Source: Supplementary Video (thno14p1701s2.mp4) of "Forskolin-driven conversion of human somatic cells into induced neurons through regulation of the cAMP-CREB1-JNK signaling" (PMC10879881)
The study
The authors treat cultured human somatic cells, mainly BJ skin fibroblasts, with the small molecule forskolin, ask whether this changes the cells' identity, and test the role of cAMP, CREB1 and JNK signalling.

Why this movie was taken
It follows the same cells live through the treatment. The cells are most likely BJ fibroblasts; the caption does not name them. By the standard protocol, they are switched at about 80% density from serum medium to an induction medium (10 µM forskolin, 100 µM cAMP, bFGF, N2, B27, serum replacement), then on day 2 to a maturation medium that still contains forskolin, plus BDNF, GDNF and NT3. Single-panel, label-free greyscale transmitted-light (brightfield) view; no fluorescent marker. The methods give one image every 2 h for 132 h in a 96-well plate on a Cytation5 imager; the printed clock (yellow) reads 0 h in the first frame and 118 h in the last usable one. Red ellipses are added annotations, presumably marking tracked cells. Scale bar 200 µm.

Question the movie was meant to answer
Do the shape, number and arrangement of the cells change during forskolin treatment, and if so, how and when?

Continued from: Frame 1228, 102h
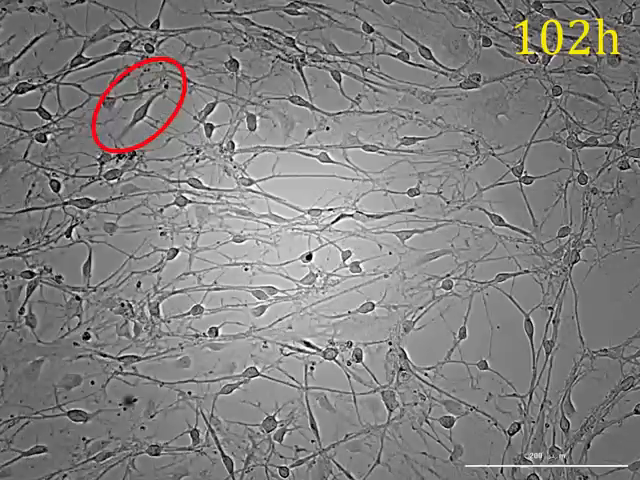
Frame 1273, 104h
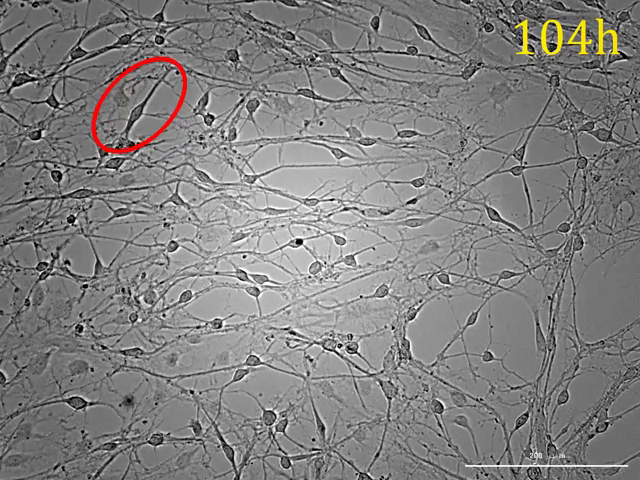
The ringed cell tightens into a more strongly two-armed form, so the broad lower arm of 102h was a brief local spread. By 104h that arm is narrow and sharply outlined, the upper arm is straight, and a smooth clearing borders the cell's right side. The body sits farther down the lower arm even though its neighbours shift slightly the other way with the view, so it has probably slid along its own axis, pulled by myosin while microtubules keep the arms rigid. Beside it, the spindle ringed until 94h is now a pale, flat patch.

Cells below also sharpen their corners: one compact body becomes a three-armed star with concave edges. A teardrop-shaped cell already sends one arm across a clearing at 102h; by 104h this arm is straighter and the body's base broader, which fits tension between anchored ends rather than a new arm. Toward the lower left, pale, flat cells remain, so the response is still uneven. Survivors therefore maintain the form by continual remodelling after four days; neuronal identity remains untested.

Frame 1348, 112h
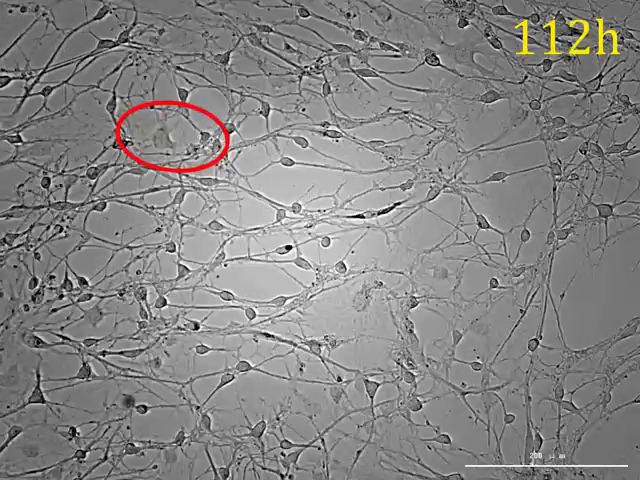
The ringed spindle, if correctly tracked, probably flattens again while a neighbour does the opposite. By 106h it is three-armed, with a side arm curving around the clearing. At 108h it faces a second compact body across a rounded opening, where a pale, flat cell lay at 104h and 106h. This is probably the spindle ringed until 94h, which broadened at 102h and has now withdrawn its lamella between anchored arms. By 110h the currently ringed body is faint, and at 112h the ring holds a broad, thin patch with a granular, nucleus-like centre, while the neighbour remains a narrow spindle at the ring's edge. The two cells stay apart at each time point, so swapped identities are less likely than opposite changes, and local adhesion and Rac-RhoA balance could separate them. The ring's interior looks softened, so its thinness is uncertain.

The dense, narrow cell near the centre, the strand of 102h, persists through 112h and is shorter and thicker again, so it is stressed or unusual in form but alive or at least intact. Elsewhere small bodies and long processes remain, so the population holds its form. Neuronal identity remains untested.

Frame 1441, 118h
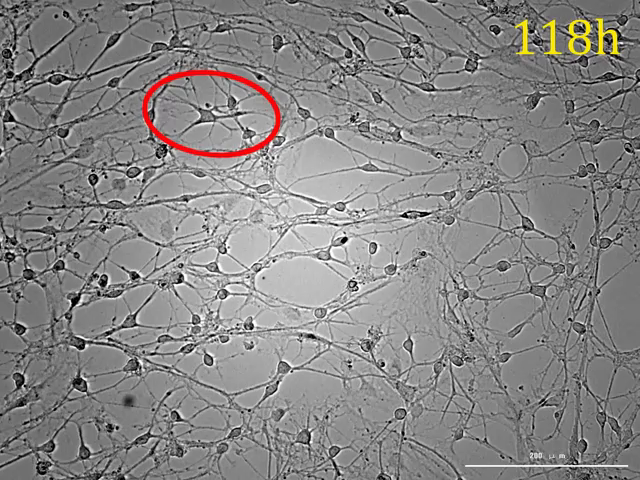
The ringed cell, if correctly tracked, turns from a flat patch into a many-armed star, repeating on day 5 the retraction first seen at 44h. By 114h its lamella has opened into rounded clearings, leaving a small body with concave edges. By 116h at least five straight arms radiate from it, and at 118h these persist with finer branches. Arms appearing together as the sheet opens suggest that low RhoA tension and lost adhesion let the lamella withdraw around microtubule-supported strands; the later fine branches could be outgrowth or belong to overlapping neighbours. Softening inside the ring at 112h leaves the starting shape less certain.

Just below, a pale, flat cell becomes clearer by 118h, so spreading remains possible. The dense central cell shortens at 114h and lengthens again by 118h, which argues against its death.

Overall, the aligned sheet became small bodies on parallel processes from about 46h to 56h, and those processes then lost their common direction: local alignment, highest at 46-60h, is now back near its value at 0h, because arms run around clearings at many angles. Some cells died or detached, and recognisable divisions were seen only up to about 38h. Neuronal identity would need markers and electrical recordings.

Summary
These cells, most likely BJ fibroblasts, balance actomyosin tension and adhesion against microtubule-supported spreading. Forskolin activates adenylyl cyclase; in other cells, the resulting cAMP acts through PKA to lower RhoA tension and through CREB1 to change transcription. Neither pathway is visible here. From 0h to about 32h the cells stayed mostly flat, spread into bare areas and lined up into a continuous sheet, as crowded fibroblasts do; a few divided, at 12h and again at 32–38h. A few cells pulled in at 36–44h. Between about 46h and 56h most cells withdrew their flat margins into small, thick bodies with long processes, probably by retracting around supported axes. From 56h to 118h the population kept this form while individual cells moved their bodies along arms, lost and regrew branches, and sometimes flattened and gathered again. Parallel processes at 62h became a branched mesh by 92h and a network around rounded clearings by 118h. Some cells died or detached, among them a neighbour that had kept the compact form for over 40h.

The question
The movie answers this partly. Shape and arrangement clearly change: a mixed, gappy culture at 0h is an aligned sheet by 32h, small bodies with parallel processes at 62h, and a branched network at 92h and 118h. Local alignment (0 random, 1 parallel) rises from about 0.2 to 0.36 by 22–40h, peaks at 0.42–0.45 between 46h and 60h, and is back near 0.2 by 118h. The main shape change falls at 46–56h, bracketing the scheduled day 2 medium switch but already visible at 46h. Number is only partly answered: flat, overlapping cells cannot be counted early on. Dividing cells are recognisable at 12h, 32h and 36h and not later, although compact bodies could hide them, and the count of compact bodies shows no sustained fall from 56h to 118h. In the same kind of protocol, BJ cells lower their cell-cycle proteins by day 2 (PMC13605807), which would fit. Without an untreated culture, the change cannot be assigned to forskolin. Neuron-like shape does not show neuronal identity, and the ring changes cells at least once, at 96h.

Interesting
First, the shape change comes late and within about 10h, whereas in LNCaP cells forskolin acts on shape within 1h without new protein (PMC3510439). BJ cells in a similar protocol become bipolar at 24–36h and more so by days 2–3 (PMC13605807), so delay may be a property of these cells. It may need transcription, density or medium exchange. I am confident of the delay, not its cause; shifting the medium switch, or inhibiting transcription, PKA or JNK before 40h, would separate these.

Second, processes first follow the sheet's earlier alignment, then lose that shared direction and appear to gather into bundles around smooth clearings by 118h. The sheet could template the processes, with adhesion between them and tension then coarsening the network. I am fairly confident of the pattern; patterned substrates, laser cutting of bundles and N-cadherin blocking would test it.

Third, some compact cells flatten and gather again: the ringed cell at 74h and 82h, a cell below it between 88h and 96h, and the formerly ringed spindle between 100h and 108h. The shape may depend on continuing low RhoA tension rather than commitment. Confidence is moderate, because overlapping cells could mimic some cases; sparse nuclear and membrane labels, a RhoA sensor and forskolin washout would test it.

